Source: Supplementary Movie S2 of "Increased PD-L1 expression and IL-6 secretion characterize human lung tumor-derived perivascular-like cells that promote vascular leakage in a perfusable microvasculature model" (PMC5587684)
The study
The authors sort mesenchymal, pericyte-like cells from human non-small cell lung cancers and from matched uninvolved lung, and compare them in culture and in a microfluidic model of small vessels.

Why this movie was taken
It is the normal-cell example of the on-chip permeability test; a companion movie uses tumour-derived cells. Human umbilical vein endothelial cells and pericyte-like cells from uninvolved lung were mixed in a fibrin gel in the central chamber of the chip, with pericyte-like cells alone in the side chambers, and cultured for seven days. Red-fluorescent (RITC-labelled) 70 kDa dextran was then added to one reservoir. The single greyscale panel shows dextran fluorescence: brighter means more dextran. The cells themselves are not labelled. The chambers have open entrances between pillars. Methods give one image every 10 s for up to 10 min, but no clock is printed and the frame count does not clearly match, so the timing of this file is unsure. Scale bar 250 µm.

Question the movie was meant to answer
Where does the dextran go over time, inside the vessel network and in the gel around it?

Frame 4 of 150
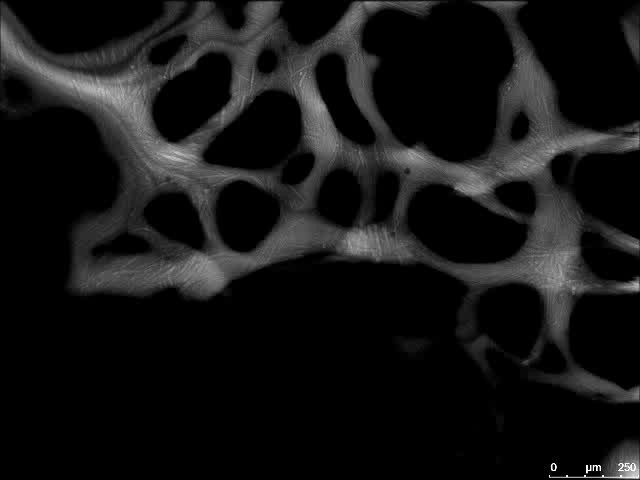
Endothelial cells have built a branching, interconnected network of hollow tubes in the fibrin, and 70 kDa dextran has just rushed into much of it: the field was empty in the first three frames. The continuous signal through the junctions shows that these lumens connect to one another. The broad upper-left lumen is only part filled, with a bright stream beside dark lanes of still-clear medium, as expected of tracer carried in by flow. The dark islands between branches are gel, where the unlabelled pericyte-like cells may sit against the vessel walls or among the fibrin fibres. The path from the loaded reservoir is not seen, since the side compartment beyond the right-hand pillars is still mostly dark.

In other engineered microvessels, pericytes lowered permeability [PMC6944695]. Dextran of this size is held back by mature capillary walls [PMC3131402] but should diffuse readily through fibrin, whose pores are far larger. The test is therefore whether the wall holds it in.

So far it does: vessel edges are sharp and even small gel islands stay dark, though the tracer has arrived too recently for slow leakage to show. Faint branches at the network's lower margin are probably still filling. The dark expanse beyond them holds no detectable tracer, so any vessels there are not yet filled. Brightness also rises with lumen depth, so brighter trunks need not hold more concentrated dextran. The fine streaks along many tubes probably reflect elongated endothelial cells lining the wall.

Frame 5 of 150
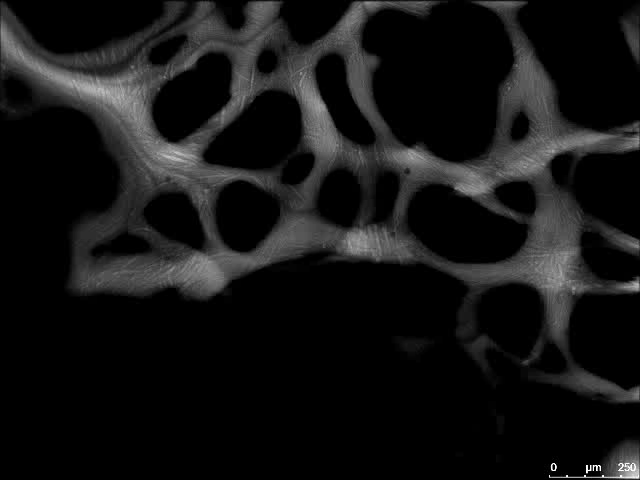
The vessel network cannot be judged over this step, because frame 5 repeats the image in frame 4. The still lumen signal therefore does not show that filling is complete, and the dark gel islands give no additional exposure time in which a leak could have appeared.

What stands is the picture already seen: dextran inside connected endothelial tubes with sharp edges, and dark gel beside them, even in narrow islands with vessel wall on all sides. Such islands would collect leaked tracer soonest, so they remain the best places to watch. Whether the faint lower branches are thin, out of focus or still filling stays open until the next new image.

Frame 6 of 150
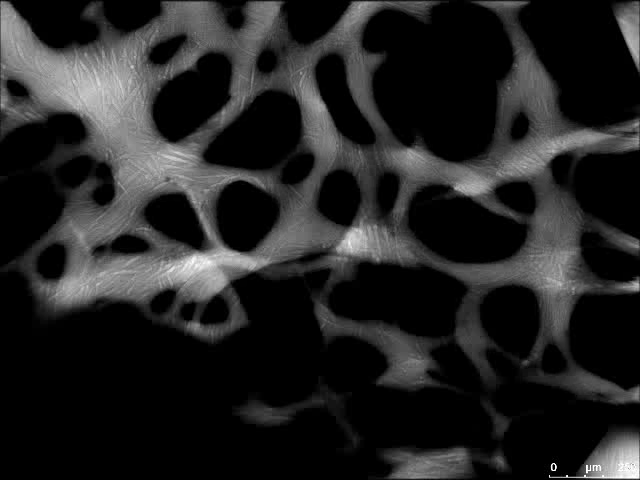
Flow has carried dextran deeper into the connected lumens. The left trunk has filled across its width into a broad, bright sinus-like lumen, and branches beyond it and below the network now carry tracer, so at least some of the faint lower branches had still been filling.

The advance reaches about 400 µm beyond the lumens lit before, too far for 70 kDa dextran to diffuse in about 10 s. Bulk flow, probably driven by the reservoir's pressure head, likely carried it, unless the true interval is longer. The side compartment beyond the right-hand pillars is also brightening, later than the nearby lumens, so it was probably not the first route by which tracer reached this part of the network.

Leakage is a poor explanation for the new lumen signal: it follows branching tubes with mostly crisp borders, outlines fresh gel islands, and shows the same wall streaks. Islands enclosed earlier remain dark, so the endothelium is still retaining dextran where it has been exposed longest. The still-dark lower left may hold unfilled or unconnected vessels.

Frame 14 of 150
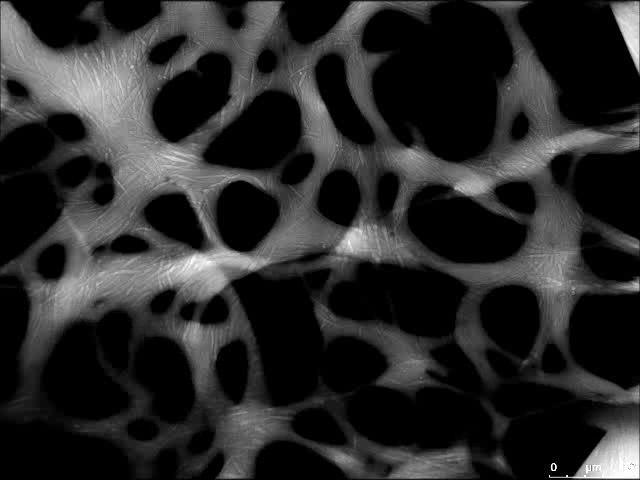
Flow is carrying dextran into the last large dark part of the network, which shows that the lower left held patent vessels still waiting for tracer. The lumens below the small loops fill first and join the lower junction. Tubes farther left then fill, including a slender one dividing a large gel island.

The signal advances in steps, with repeated images between them, roughly one new image per 2.5 frames. That would make about 60 images in 150 frames, matching 10 s for 10 min, so this interval is probably about 30 s. Several hundred micrometres in that time again points to bulk flow, not diffusion.

The newest branches are dim, probably because the front is still mixing with clear medium, or because these lumens are shallow. Older trunks hold steady, so filling there looks complete. Islands among them stay dark after this longer exposure, which makes large endothelial gaps unlikely, though slow transport across the wall remains untested.

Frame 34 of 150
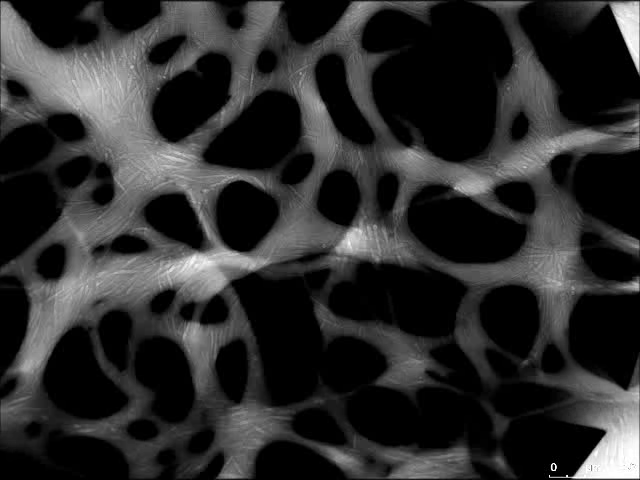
The network finishes filling. Flow carries dextran through the lower-left lumens in about the first half of this interval, outlining new gel islands and brightening the slender dividing tube, and then the signal there changes little. Even these late branches were open and connected.

A slower process now shows at the two right-hand entrances. A smooth, edgeless haze spreads from the bright side compartment into the gel between the pillars, growing steadily at the lower entrance and appearing later at the upper one. It is graded away from the source and does not follow tubes, so it is probably dextran diffusing directly into exposed fibrin, perhaps helped by slight interstitial flow. Leakage through nearby vessel walls could add to it.

This acts as a built-in control: fibrin admits the tracer and the display can show it. Interior islands stay dark despite being closely surrounded by filled lumen, so the endothelium is the likely barrier. The straight-edged dark blocks beside the entrances are pillars and say nothing about leakage.

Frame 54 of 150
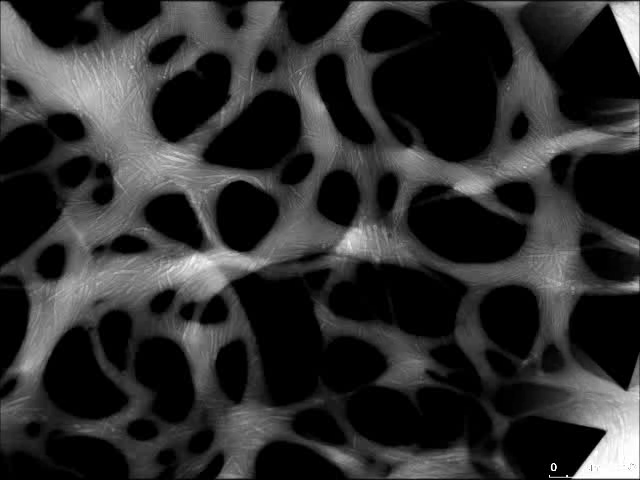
The endothelium keeps its dextran while the tracer front in the fibrin advances from the side compartment. Lumen brightness holds nearly steady, so filling is essentially complete and the remaining change is in the gel. From the lower entrance the haze spreads gradually into the elongated gel island, brightest toward the source, and the small triangular island nearby turns faintly grey. The upper haze deepens, and the gel near the side compartment between two right-hand branches starts to grey.

This slow, graded spread over roughly 80 s fits diffusion through fibrin, probably with some interstitial flow. Islands that look enclosed also receive tracer, probably because the gel continues above and below the tubes. They are therefore not sealed pockets, and any leaked dextran could spread and dilute. Leakage from bordering vessels may contribute here.

Interior islands, surrounded by filled lumen for longer, stay dark, so wall leakage remains below what the display reveals. Position relative to the entrances, not contact with vessels, predicts where gel brightens.

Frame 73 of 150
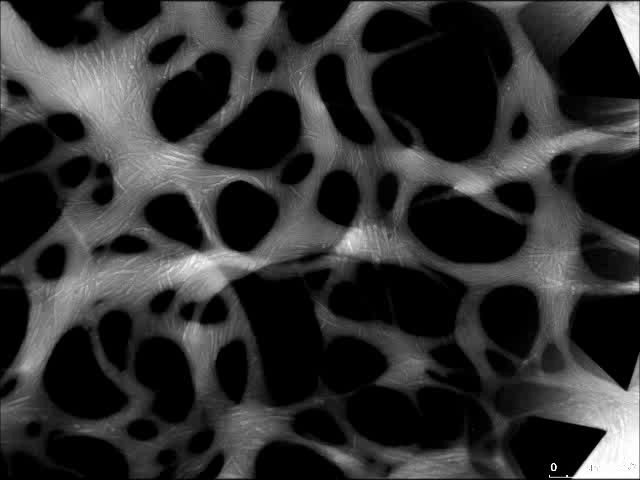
The endothelial walls still hold dextran in the lumens while tracer keeps seeping through the fibrin from the right-hand entrances. The process is the same as before but has moved inward: the elongated and triangular islands grow two to three times brighter, the elongated one greying further toward its inner end, and the small gap just inward of the triangle turns faintly grey. The upper haze roughly doubles and the gel between the two right-hand branches triples in brightness.

The triangular island and the larger round one next to it share the same filled trunk, yet the round one, farther from the entrance, stays essentially dark. If that trunk leaked evenly, both should grey, so the side compartment is the more likely main source, though a local leak near the entrance remains possible. The gradual, graded advance over roughly 75 s fits diffusion, perhaps with slow interstitial flow.

Lumen brightness is steady and the interior islands remain dark, so retention now holds over a longer exposure. Leakage below the display's black level still cannot be excluded.

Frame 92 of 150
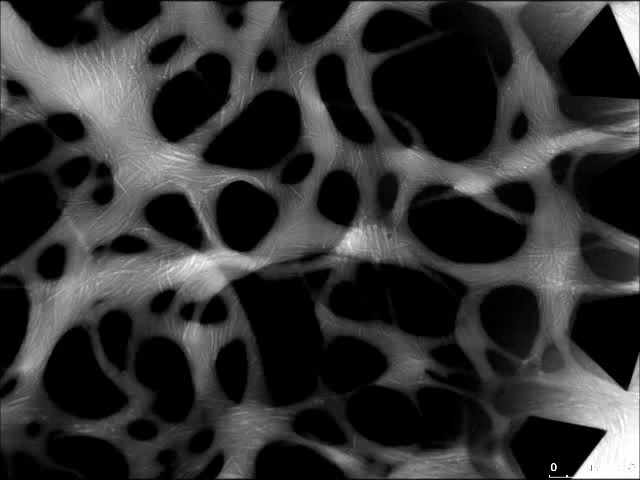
The tracer front in the fibrin now reaches the round gel island, which the last note found still dark. Grey builds there gradually, strongest on the side toward the lower entrance and weakest at its far, inner edge. The elongated and triangular islands nearer the source keep brightening, by well over half again. A second front enters the upper corner of the large upper gel island, beyond the vessel that borders the upper haze, and fades inward from there. In both places the order follows distance from the side compartment, as diffusion through gel above and below the tubes would predict.

The adjoining vessels could also be leaking, since graded greying alone cannot exclude slow wall passage. However, the large oval island farther up the trunk stays dark, which argues against much leakage along it.

Lumen signal holds steady and most interior islands remain black, so the endothelium is still retaining its dextran. The narrow mid-network island is an exception: it has risen clearly, about threefold over this interval, although wider gel between it and the entrances is still black. Early wall leakage is the better guess, because light from out-of-focus lumens should not grow while those lumens stay steady.

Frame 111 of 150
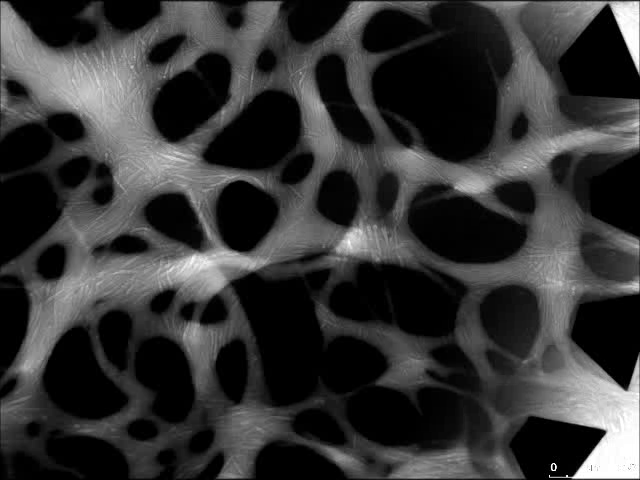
The gel around the vessels keeps taking up dextran on two scales. Near the entrances the fronts move on: the round island greys to almost three times its last level, still most strongly on its source side, the elongated and triangular islands brighten by about 40%, and haze extends into the gel just inward of them. In the large upper island the front from its upper corner doubles in brightness and reaches farther in. Diffusion through fibrin explains these graded advances without leakage.

Deeper in the network, the narrow island doubles in brightness and its rounder neighbour, the long island above them and one small island farther left lift faintly off black. These lie far from the entrances, and some gel between, such as the middle of the large upper island, stays black. Slow wall leakage is therefore more likely here, near the limit of what the display shows. The large oval island also lifts slightly, so it is weaker evidence against trunk leakage than it seemed.

Lumens close to the right-hand entrances brighten by several per cent while lower-left lumens do not change, as expected if tracer-bearing gel now lies above or below the nearer tubes. Most other interior islands remain black and no plume appears at any wall, so the endothelium still retains most of its dextran without obvious holes.

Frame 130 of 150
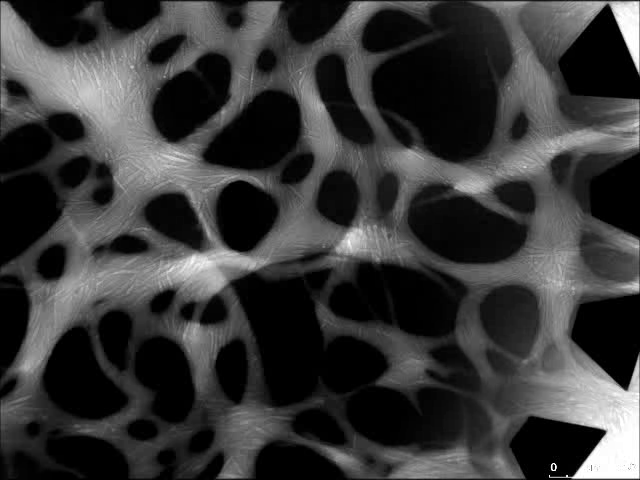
The gel is still gaining dextran steadily, so the system has not reached a plateau. Over roughly 75 s the round island near the lower entrance greys by about half again and the elongated and triangular islands by almost a fifth. Uptake nearest the source is slowing, but the elongated island's drop in brightness from source end to inner end is unchanged, so the gel there is not yet near balance. The front in the large upper island also spreads farther inward.

Farther in, the large oval island and the rounder mid-network island more than double and the narrow one brightens by about 40%. Several upper-left islands, more than a millimetre from the right-hand entrances, now lift off black too. Tracer creeping through gel could explain the oval island, but it is unlikely to reach so far left in this time, so slow wall passage is favoured there unless an unseen compartment supplies tracer. Islands among the lower-left vessels remain black, so any leakage is uneven or partly hidden below black. No plume marks an open gap.

Lumens hold their dextran; those in the upper and right-hand network brighten by a few per cent, probably from tracer in gel over and under them. Pericyte-like cells may contribute to this tightness, but they are unlabelled and this movie has no endothelium-only comparison.

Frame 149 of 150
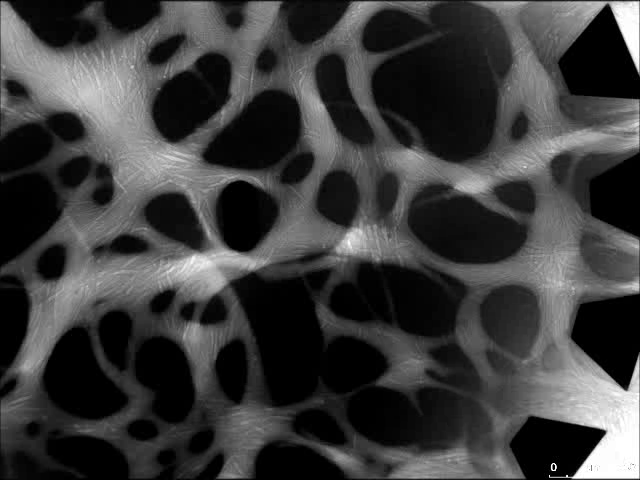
The endothelium ends the movie still holding most of its dextran, but the gel is still filling. Over roughly 75 s the round island near the lower entrance brightens by more than a third and its triangular neighbour by about 15%, consistent with continued diffusion from the side compartment. The front in the large upper island has spread across it, brightest at its upper corner.

The more telling rise is deeper in. The large oval, rounder mid-network and long upper islands each gain about as much as one another and nearly double, and upper-left islands more than a millimetre from the right-hand entrances keep rising, several of the smallest most. Diffusion from that side is unlikely to reach so far in about 10 min. Slow passage across nearby walls fits better, since a small island has much vessel wall for its volume of gel, though tracer from a compartment outside the view could contribute. The central island looks black beside grey neighbours, but its rise stops at a straight edge made by video compression, so it says nothing about wall tightness.

Upper and right-hand lumens brighten slightly along with the gel, probably from tracer above and below them; lower-left lumens do not, and the gel islands there remain black. No plume marks an open gap. Over this exposure the wall is a strong but probably not absolute barrier; the pericyte-like cells' share in it cannot be judged here.

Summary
Endothelial cells have built a connected network of open tubes in fibrin, which carries dextran by flow and largely holds it in. If each frame represents about 4 s, inferred from the repeated images, the movie covers roughly 10 min. The field is empty in frames 1–3, and much of the network is loaded one new image later, at frame 4 (about 10 s). By frame 14 (about 1 min) tracer has crossed hundreds of micrometres into most other lumens, too fast for diffusion, so bulk flow probably carried it. The last lower-left tubes fill by about frame 24 (1.5 min). Lumen brightness then holds until late, when upper and right-hand lumens rise by about 6–20% (frames 92–149), probably from tracer in gel above and below them, while lower-left lumens stay constant.

A slower process overlaps. From frames 11–24 dextran spreads from the bright side compartment through the right-hand entrances into the gel. By frame 54 (3.5 min) it has reached islands nearest the lower entrance, and by frame 92 (6 min) the round island farther in and the upper corner of the large upper island. This filling continues to the end without a plateau. The narrow mid-network island rises from about frame 73, and from frames 104 to 149 (7–10 min) most upper-network islands lift off black, including ones far to the left. Islands among the lower-left vessels stay black.

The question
The movie answers the question partly. Dextran goes first into the vessel lumens (frames 4–24) and mostly stays there. It also enters the gel, chiefly from the side compartment: frames 54 to 149 show greying that is strongest near the entrances and weakens inward. Islands in the upper left, more than a millimetre from those entrances, also grey late (frames 111–149). At an assumed diffusivity of 40–80 µm²/s, diffusion from the right would deliver almost nothing there by then, so slow passage through vessel walls is the better guess, unless a compartment outside the view supplies tracer. No plume marks an open hole. A permeability value would need raw intensities, certain timing and a region clear of the side source. In the companion tumour-cell movie tracer floods more of the gel: about 65% of the area dark at frame 14 brightens by frame 149, against about 37% here. That front also comes from the entrance side through a sparser network, so it does not isolate wall permeability, and without an endothelium-only chip the pericyte-like cells' contribution cannot be judged.

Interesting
1. Slender branches appear or lengthen late: a spur into the large upper gel island extends between frames 14 and 73 and keeps brightening, and threads cross the long upper island by frame 92 and an upper-left island by frame 111. They may be narrow or blind-ended sprouts filling slowly, though tracer outlining cell processes is possible. Moderately sure; test with endothelial and pericyte labels, confocal imaging and flow-tracking beads.

2. Islands far from the entrances grey unequally. The narrow mid-network island rises first, and several of the smallest upper-left islands end brighter than larger ones nearby, while lower-left islands, bordered by dimmer and later-filled vessels, stay black. This could mean leakage set by wall area per volume of gel, or walls that differ in junctions or pericyte coverage. Low confidence, because the signal is near the black level, gel depth may differ and video compression distorts faint areas such as the central island. Test by mapping leakage in 3D, then staining VE-cadherin, basement membrane and pericytes in the same vessels.

3. Fine streaks run along many tubes but lie crosswise at one bright junction. They may mark endothelial borders or wall folds, with local cell alignment set by flow or tension. The pattern is clear, its cause uncertain. Test with CD31 and actin staining under altered flow.

